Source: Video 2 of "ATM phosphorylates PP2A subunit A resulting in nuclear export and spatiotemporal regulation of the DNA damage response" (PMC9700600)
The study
The authors study PR65, the scaffolding (A) subunit of the phosphatase PP2A, and its serine 401, a target of the DNA-damage kinase ATM. They compare wild-type PR65 with S401A (cannot be phosphorylated there) and S401D (mimics phosphorylation) in DNA repair, growth and location in the cell.

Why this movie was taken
It is one of three live-cell movies, one per PR65 version. From the file order this one should be S401A, but no label in the frames confirms it. HEK293 cells were transfected with PR65 fused to PAmCherry, which fluoresces red only after activation by 405 nm light. A 4 µm × 4 µm region within the nucleus (white square) was hit with a 405 nm laser, which activates the tag and also damages DNA. Red is PAmCherry signal, over a grey transmitted-light image; the bright red granules are not explained in the paper. Single panel; followed for up to 300 s, frame interval not given. Scale bar 10 µm.

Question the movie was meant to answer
After the laser pulse, where is the red signal in the cell, and does its distribution between nucleus and cytoplasm change over time?

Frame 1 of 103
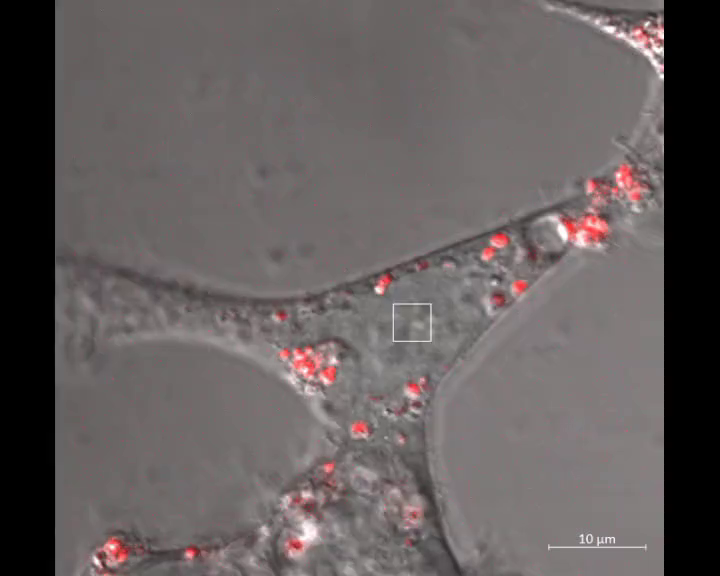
The scaffold PR65 organises the phosphatase PP2A: its stacked HEAT repeats hold the catalytic subunit and one of several regulatory subunits, which direct the enzyme to substrates in nucleus or cytoplasm. After DNA breaks, ATM can phosphorylate PR65 at S401; this cell probably carries S401A, which blocks that step. The 405 nm pulse will damage DNA and switch on PAmCherry in the same nuclear patch, so the PR65 lit there can be followed. Free molecules should spread through the nucleoplasm within seconds. Leaving should be slower, since the fusion, at roughly 90 kDa, is too large to pass nuclear pores easily and probably needs export.

The cell is spread, with tapering extensions touching neighbours. Its nucleus probably fills the smooth, organelle-poor centre, although the envelope is hard to trace; the target square encloses a small dense body, possibly a nucleolus. Neither nucleoplasm nor cytoplasm shows diffuse PAmCherry signal above background, so the tagged pool appears still dark, as expected before activation. Bright granules already crowd the cytoplasm around the nucleus and occur in neighbouring cells, so the pulse did not create them. They may be autofluorescent lysosomes or aggregated material, and cannot be read as PR65 leaving the nucleus.

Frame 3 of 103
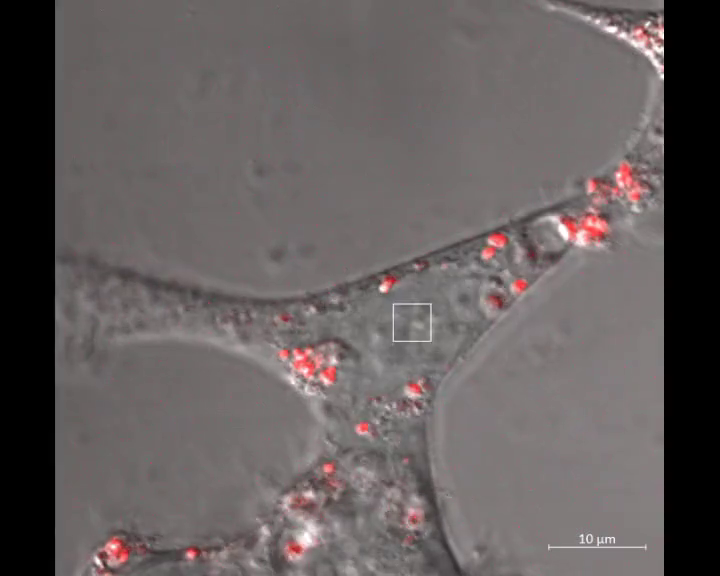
The cell still shows no activated PR65: inside the target square and across the surrounding nucleoplasm, PAmCherry signal stays at background. The 405 nm pulse has probably not been delivered yet, although one that activated too little protein to see would look the same. These frames therefore serve as a baseline.

The cytoplasm, meanwhile, is active. Some granules shift individually while the dense cluster beside the nucleus stays put, so the cell as a whole is not drifting. A small granule below the nucleus seems to jump about 2 µm toward the adjoining cell region by the next frame, then pause, if it is the same granule. A larger one nearby moves only about half a micrometre. Such uneven movement fits lysosomes or other vesicles, perhaps pulled along microtubules by motors, and slightly favours them over large immobile aggregates. Later granule movement should therefore not be counted as PR65 redistribution.

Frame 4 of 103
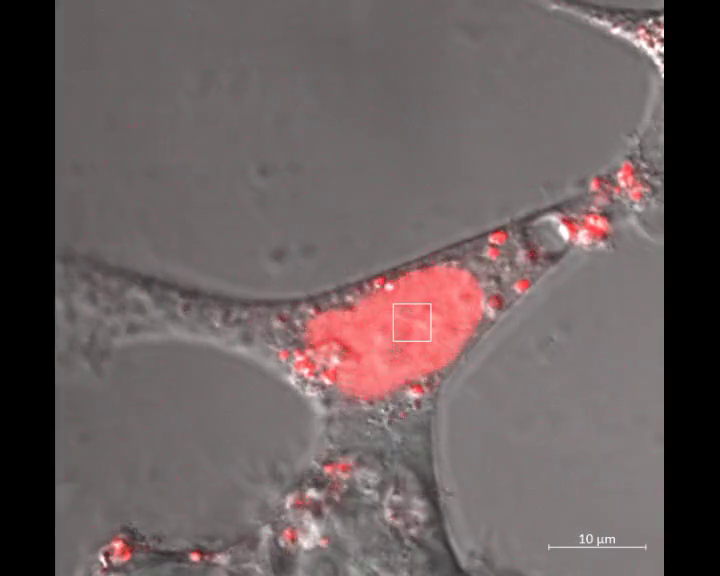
The 405 nm pulse has now switched on PAmCherry-PR65, and the activated protein fills the whole nucleus, about 20 µm long, rather than the targeted patch. PR65 is therefore probably mostly mobile: free molecules can cross a nucleus in seconds. Vesicles and cytoplasmic texture have also changed as much across this step as over three to five ordinary frames, so the pulse probably took extra time in which mixing could happen. Scattered 405 nm light activating protein outside the square could add to this. No extra PR65 is visible at the damaged site, although the display is close to saturation and could hide a modest enrichment.

The signal drops steeply at the nuclear edge, so the envelope is holding most of the activated pool in at this early point. The cytoplasm is not quite empty: a faint haze, at most about a tenth of the nuclear signal, lies in the process beyond the far end and at the base of the left extension, whose outer part stays at background. It is probably cytoplasmic PR65 activated by light beside the nucleus. None of this yet speaks to slower export, or to S401.

The nucleus does occupy the smooth centre, indented beside the granule cluster. A small dimmer spot near its far end, matching a round body seen before activation, is another nucleolus candidate.

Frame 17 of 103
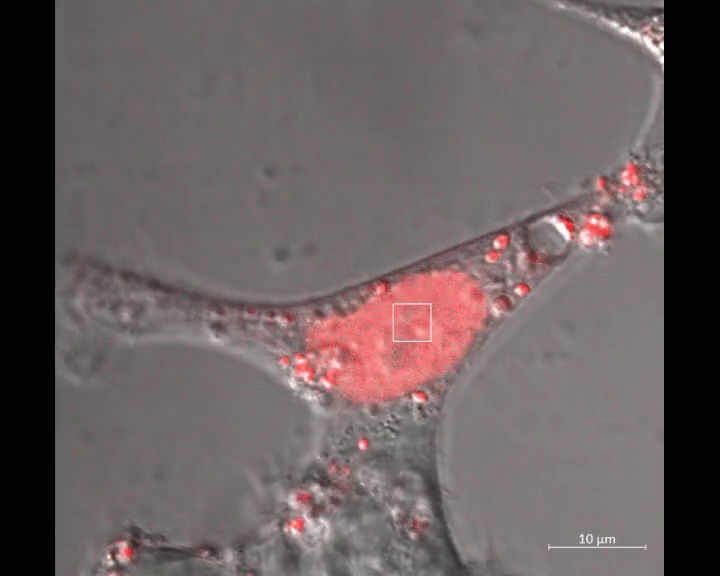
The nucleus still holds most of the activated PR65, but its signal is about 16% below its level just after the pulse: the nearly even fill turns grainy across the nucleoplasm, gradually and everywhere at once. Meanwhile a faint haze of PAmCherry advances along the left extension, rising first near the nucleus and later farther out. It reaches only about 5% of the nuclear signal. Activated PR65 is therefore spreading through the cytoplasm, either because some leaves the nucleus slowly or because protein activated beside the nucleus diffuses outward. Bleaching or a small focus shift, hinted at by changed granule contrast, could also dim the nucleus.

As the signal drops out of display saturation, poorer zones emerge, one in the nuclear centre and another inside the square. These are probably nucleoli that exclude PR65, so the body in the square regains standing as a nucleolus candidate. PR65 is not visibly gathering at the damaged site.

One granule leaves the cluster below, which it had joined just after the pulse, runs nearly 3 µm toward the nucleus, then stalls short of it. This stop-and-go run fits motor transport of a vesicle, not PR65 leaving the nucleus.

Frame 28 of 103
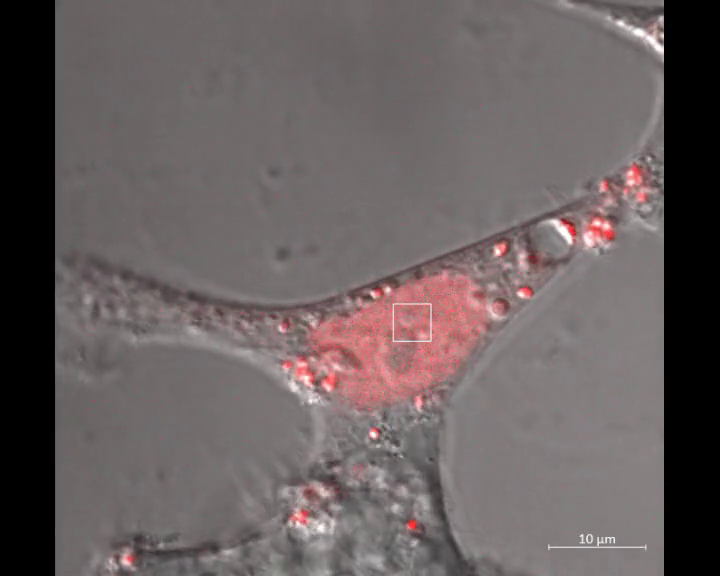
The nucleus loses about another third of its activated PR65 signal, gradually and throughout the nucleoplasm, yet PAmCherry still falls off sharply at its edge. Much of the dimming precedes a late change in granule contrast, so defocus alone is an unlikely cause; slow export and bleaching both remain possible. The left extension keeps its faint haze: the part near the nucleus levels off while the outer part gains, as PR65 spreading down the process would. The region below, which belongs to the adjoining cell, gains none, so the haze follows this cell's cytoplasm and is not a general background rise. It remains only about 5% of the nuclear signal.

The central PR65-poor body now stands out more clearly against the surrounding nucleoplasm, strengthening its reading as a nucleolus. The nucleus has moved about 1 µm toward the adjoining cell since the pulse, so the drawn square no longer marks exactly the same chromatin. Neither the square nor the shifted patch shows PR65 being held on broken DNA.

The granule below the nucleus resumes its run, moving about 2 µm closer, then retreats roughly 1 µm. Such reversals fit a vesicle, perhaps a lysosome, pulled by opposing dynein and kinesin motors.

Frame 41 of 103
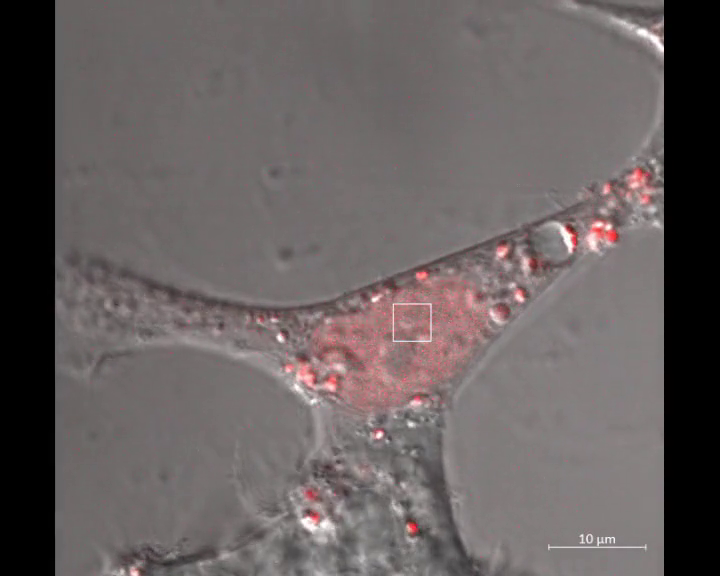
The nucleus loses about 40% of its remaining PR65 signal, to roughly a third of the level just after the pulse, steadily and across its whole area, with no step that would suggest a sudden opening of the envelope. The PAmCherry fill is now thin and speckled, yet the nuclear outline can still be traced. Granules in the process beyond the far end keep almost all their brightness, which argues against a general loss of detection, but those beside the nucleus and in the adjoining cell dim, so granules are a poor guide to bleaching or focus.

In the left extension the haze near the nucleus falls by about a third, while farther out it holds steady. Bleaching alone should dim cytoplasm and nucleus alike, so the outer haze holding up suggests that some PR65 is still arriving, by slow export or by spread along the process. The narrowing nucleus-to-cytoplasm difference nevertheless comes mainly from the nucleus. The damaged patch dims with its surroundings, again showing no visible retention of PR65.

The granule below the nucleus backs away about 1.5 µm, then returns, further support for motor-driven vesicle transport. Beside the neighbouring region, a thin curved process, probably a filopodium, comes into view and then fades, perhaps by leaving the focal plane.

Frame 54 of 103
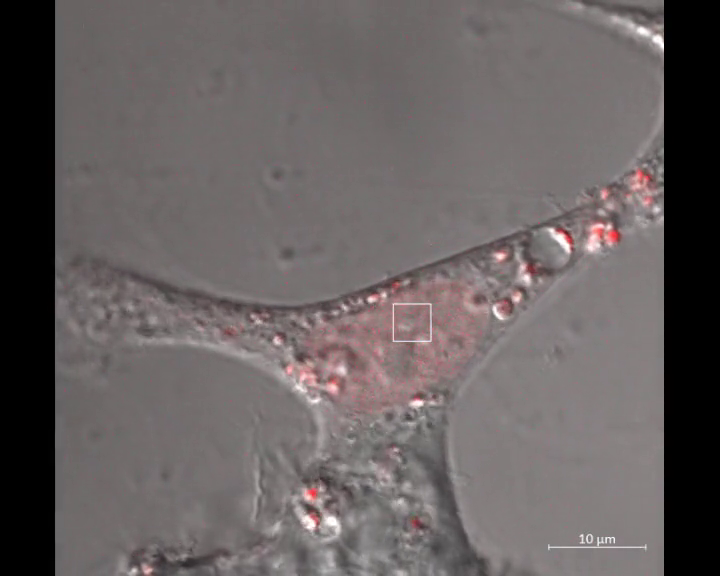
The nucleus is still losing activated PR65 signal, by nearly 40% over this stretch, to about a fifth of its level after the pulse. The loss runs across its whole area, and its outline remains traceable, so what can be seen is still mainly nuclear. The haze in the left extension is still present but now declines too, in its middle and outer parts at roughly the same pace as the nucleus. Bleaching with little further net export would do this. The zone just below the nucleus carries no clear haze of its own; the nucleus has edged in that direction. The damaged patch fades with its surroundings, so PR65 is still not visibly held on broken DNA.

More granules now dim, and the nuclear texture and a round vesicle beside the nucleus change contrast, so focus drift may add to the nuclear loss, alongside bleaching and export.

One granule glides about 3 µm along the upper nuclear border, probably carried by motors. The one below the nucleus fades abruptly while shifting away, probably leaving focus. The filopodium-like process is visible again, supporting a focal change rather than retraction.

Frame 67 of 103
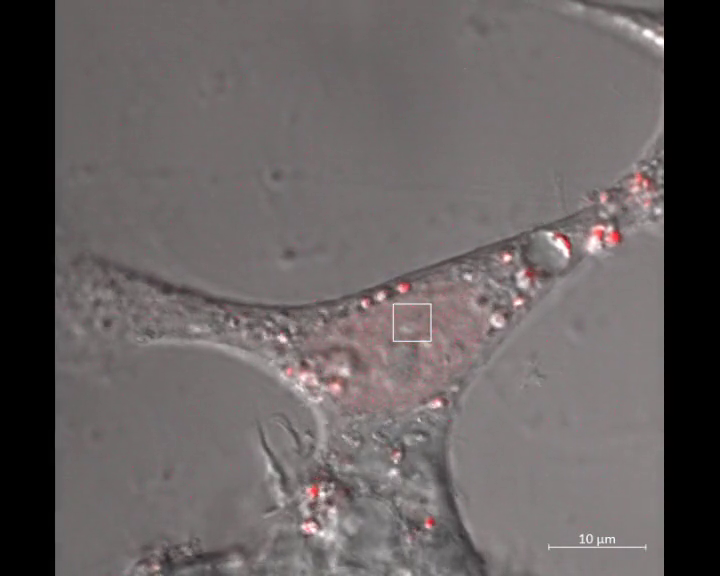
The nucleus loses about another third of its remaining PR65 signal, to roughly 14% of the level after the pulse. The drop looks small only because little is left; in proportion it is nearly as fast as before. The signal still ends at a traceable nuclear edge. The haze in the left extension sinks almost to its pre-activation level. Nucleus and cytoplasm fading together fits bleaching better than PR65 passing from one to the other, but any protein still leaving would now be too faint to follow. The damaged patch again shows no visible retention of PR65.

Vesicle traffic continues, so the irradiated cell is still active. A granule in the left extension appears to run about 4 µm toward the nucleus, then is lost from view, while one on the lower nuclear border slides about 2 µm along it. The granule below the nucleus brightens again, supporting a focus change rather than loss. Beside the neighbouring region, a second curved process joins the first; both are probably filopodia extending or swinging into focus.

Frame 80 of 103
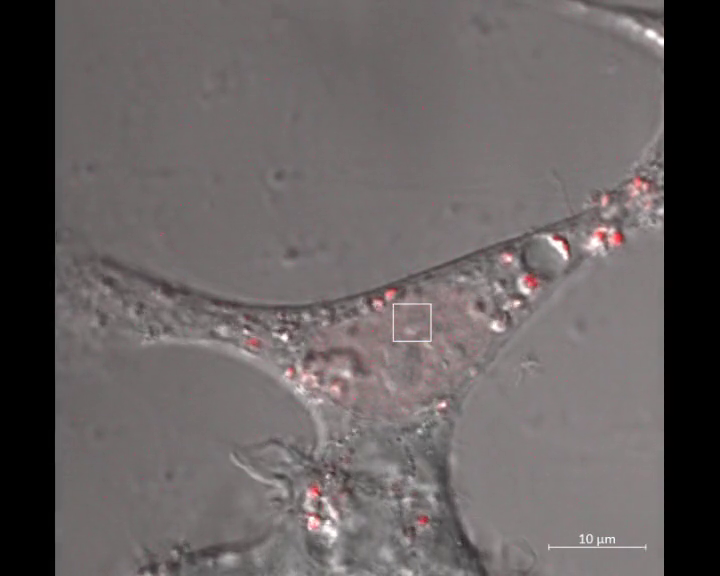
The nucleus still holds most of the activated PR65 that can be seen, though its PAmCherry signal drops by about a quarter, to roughly a tenth of the level after the pulse, more slowly in proportion than before. The edge remains traceable, and along the lower border the envelope shows as a fine line where the signal stops. Neither the left extension nor the region below the nucleus gains diffuse signal, so any export is slow or too diluted to see, and bleaching remains a sufficient explanation for the loss. The nucleus and the vacuole beyond it now lie about 2 µm closer to the adjoining cell than just after the pulse, while the left extension has hardly moved sideways, so the cell body itself has shifted and the square covers only part of the irradiated chromatin. PR65 gathers neither there nor in the shifted patch.

The granule on the upper nuclear border moves back about 1.5 µm and closes up with its neighbour, while the one below wanders roughly 3 µm away from the nucleus and fades, probably leaving focus. A granule brightening in the left extension is therefore likely a vesicle, not exported PR65.

The two curved processes lean outward together and converge into a flattened loop, so they may be edges of one membrane fold, probably an actin-driven ruffle, rather than separate filopodia as I suggested.

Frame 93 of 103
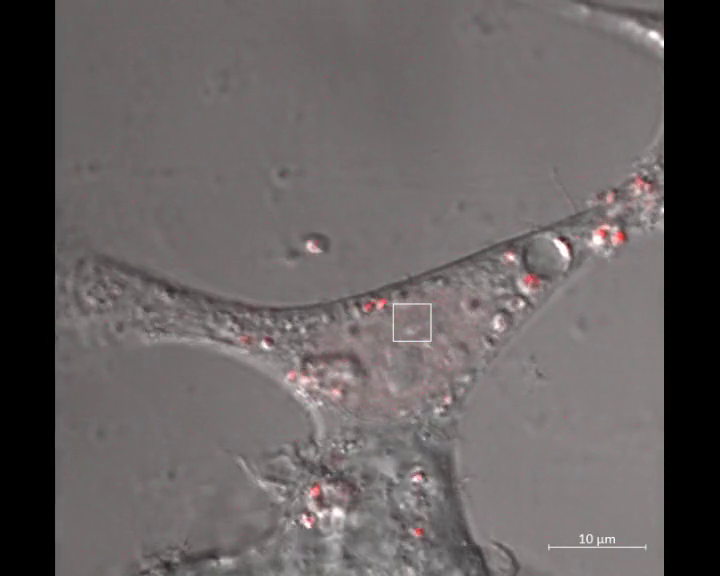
The nucleus still retains most of the activated PR65 that can be seen. Its PAmCherry signal loses about another quarter, to roughly 8% of the level after the pulse, stops at the same edge, and has no matching diffuse gain in the cytoplasm. Any net export is therefore slow or hidden by dilution, with bleaching still a sufficient explanation for the loss. The damaged patch shows no retention.

A fluorescent body a few micrometres wide drifts in through the medium, moving about 5 µm per frame on average, and ends above the left extension. It is probably debris or a fragment shed by another cell. Because it reached the field from outside the targeted region, its brightness supports autofluorescent or aggregated material as a source of granule-like signal, independent of the pulse.

Vesicle traffic continues: the upper-border pair shifts about 1 µm together, and a granule below the nucleus moves roughly 2 µm toward it. The membrane fold holds its loop, then late on crumples into finer processes, as an actin-driven ruffle might when collapsing, although a focus change could contribute.

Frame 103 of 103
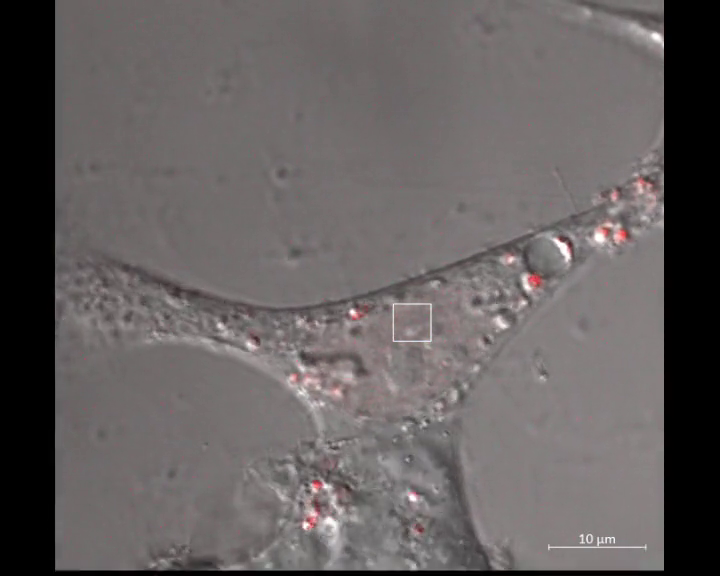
The nucleus ends the movie with only about 7% of the PAmCherry signal it had just after the pulse, but what can still be seen is mainly there. Its faint fill remains distinct from the cytoplasm, which has no clear diffuse signal left, and the damaged patch shows no retention. Over these minutes PR65 never built up in the cytoplasm beyond the weak, passing haze in the left extension, so any net export was small, slow or too diluted to detect. If this is S401A, that would fit a form that leaves the nucleus poorly without S401 phosphorylation, but testing it needs wild-type and S401D cells, corrected for bleaching and focus. Focus drift continues here, with vesicles and the dark groove beside the granule cluster changing contrast.

The upper-border granules close up and move about 2 µm away from the square, while two in the left extension come together; either pair may be docking or merely overlapping. The floating body, if the same one, reappears beyond the left extension and then leaves, so it was not captured by the cell. The neighbour's fine processes fade, through retraction or defocus.

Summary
PR65 is the scaffold that holds PP2A's catalytic and regulatory subunits together, and ATM can phosphorylate it at S401 after DNA damage. Frame times are not given; if 103 frames span 300 s evenly, each lasts about 3 s, but the pulse step between frames 3 and 4 looks longer. In frames 1–3 the cell shows only granules, with no diffuse PAmCherry signal. By frame 4 activated PR65 fills the nucleus well beyond the targeted square, as rapidly diffusing molecules would, although scattered 405 nm light may have helped. The nuclear signal then falls smoothly, to about 84% of its first level at frame 17, a third at frame 41 and 7% at frame 103. A faint haze, about 5% of the nuclear signal, spreads outward along the left extension by frames 10–30 and fades by about frame 65. Bleaching probably explains most of the dimming, with some contribution from focus drift and slow export. The nucleus and nearby vacuole shift about 2 µm toward the adjoining cell. Vesicles keep moving, so the irradiated cell stays active.

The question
After the pulse, activated PR65 is overwhelmingly nuclear, with a steep fall at the nuclear edge (frames 4 and 17) and no visible build-up at the damaged site, even when its shift is allowed for. The distribution changes slightly: between frames 4 and 40 the cytoplasm of the left extension gains signal while the nucleus loses it. This could be slow export, or spread of protein activated beside the nucleus. Cytoplasm never rises above about a tenth of the nuclear signal there, and most narrowing of the contrast comes from the nucleus dimming. The two companion movies look different: cytoplasm goes from about 0.6 to 2.1 times the nuclear signal in the first (frames 4–54), and from about 1.3 to 2.6 in the third, S401D (frames 4–41). Their whole-cell signal also falls by about 70–80% by frame 54, so bleaching of this size is plausible here. Stronger nuclear retention in this cell would fit S401A, but the variant is unconfirmed, each movie shows one activated cell, and starting distributions differ.

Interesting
First, granules carry signal before activation, even in neighbouring cells. They could be autofluorescent lysosomes, or lysosomes storing already activated PAmCherry; mCherry keeps fluorescing in lysosomes (PMC3931630). That they are independent of the pulse is near certain; their identity is a guess. Untransfected cells, spectral imaging and a lysosome dye would test it.

Second, PR65 is depleted by roughly 10–20% in a central nuclear body, best seen in frames 17 to 67, which may be a nucleolus. If so, PP2A holoenzymes containing PR65 may have less access there. I am fairly sure of the depletion, less of the identity. A nucleolar marker such as fibrillarin, with PAmCherry alone as control, would test it.

Third, the haze in the left extension rises near the nucleus first and farther out later, over tens of seconds. Soluble protein released at once should cover this distance faster, so continued slow supply from the nucleus is my guess. Activating a spot in the cytoplasm, and repeating the nuclear pulse with nuclear export blocked, would separate spread from export.

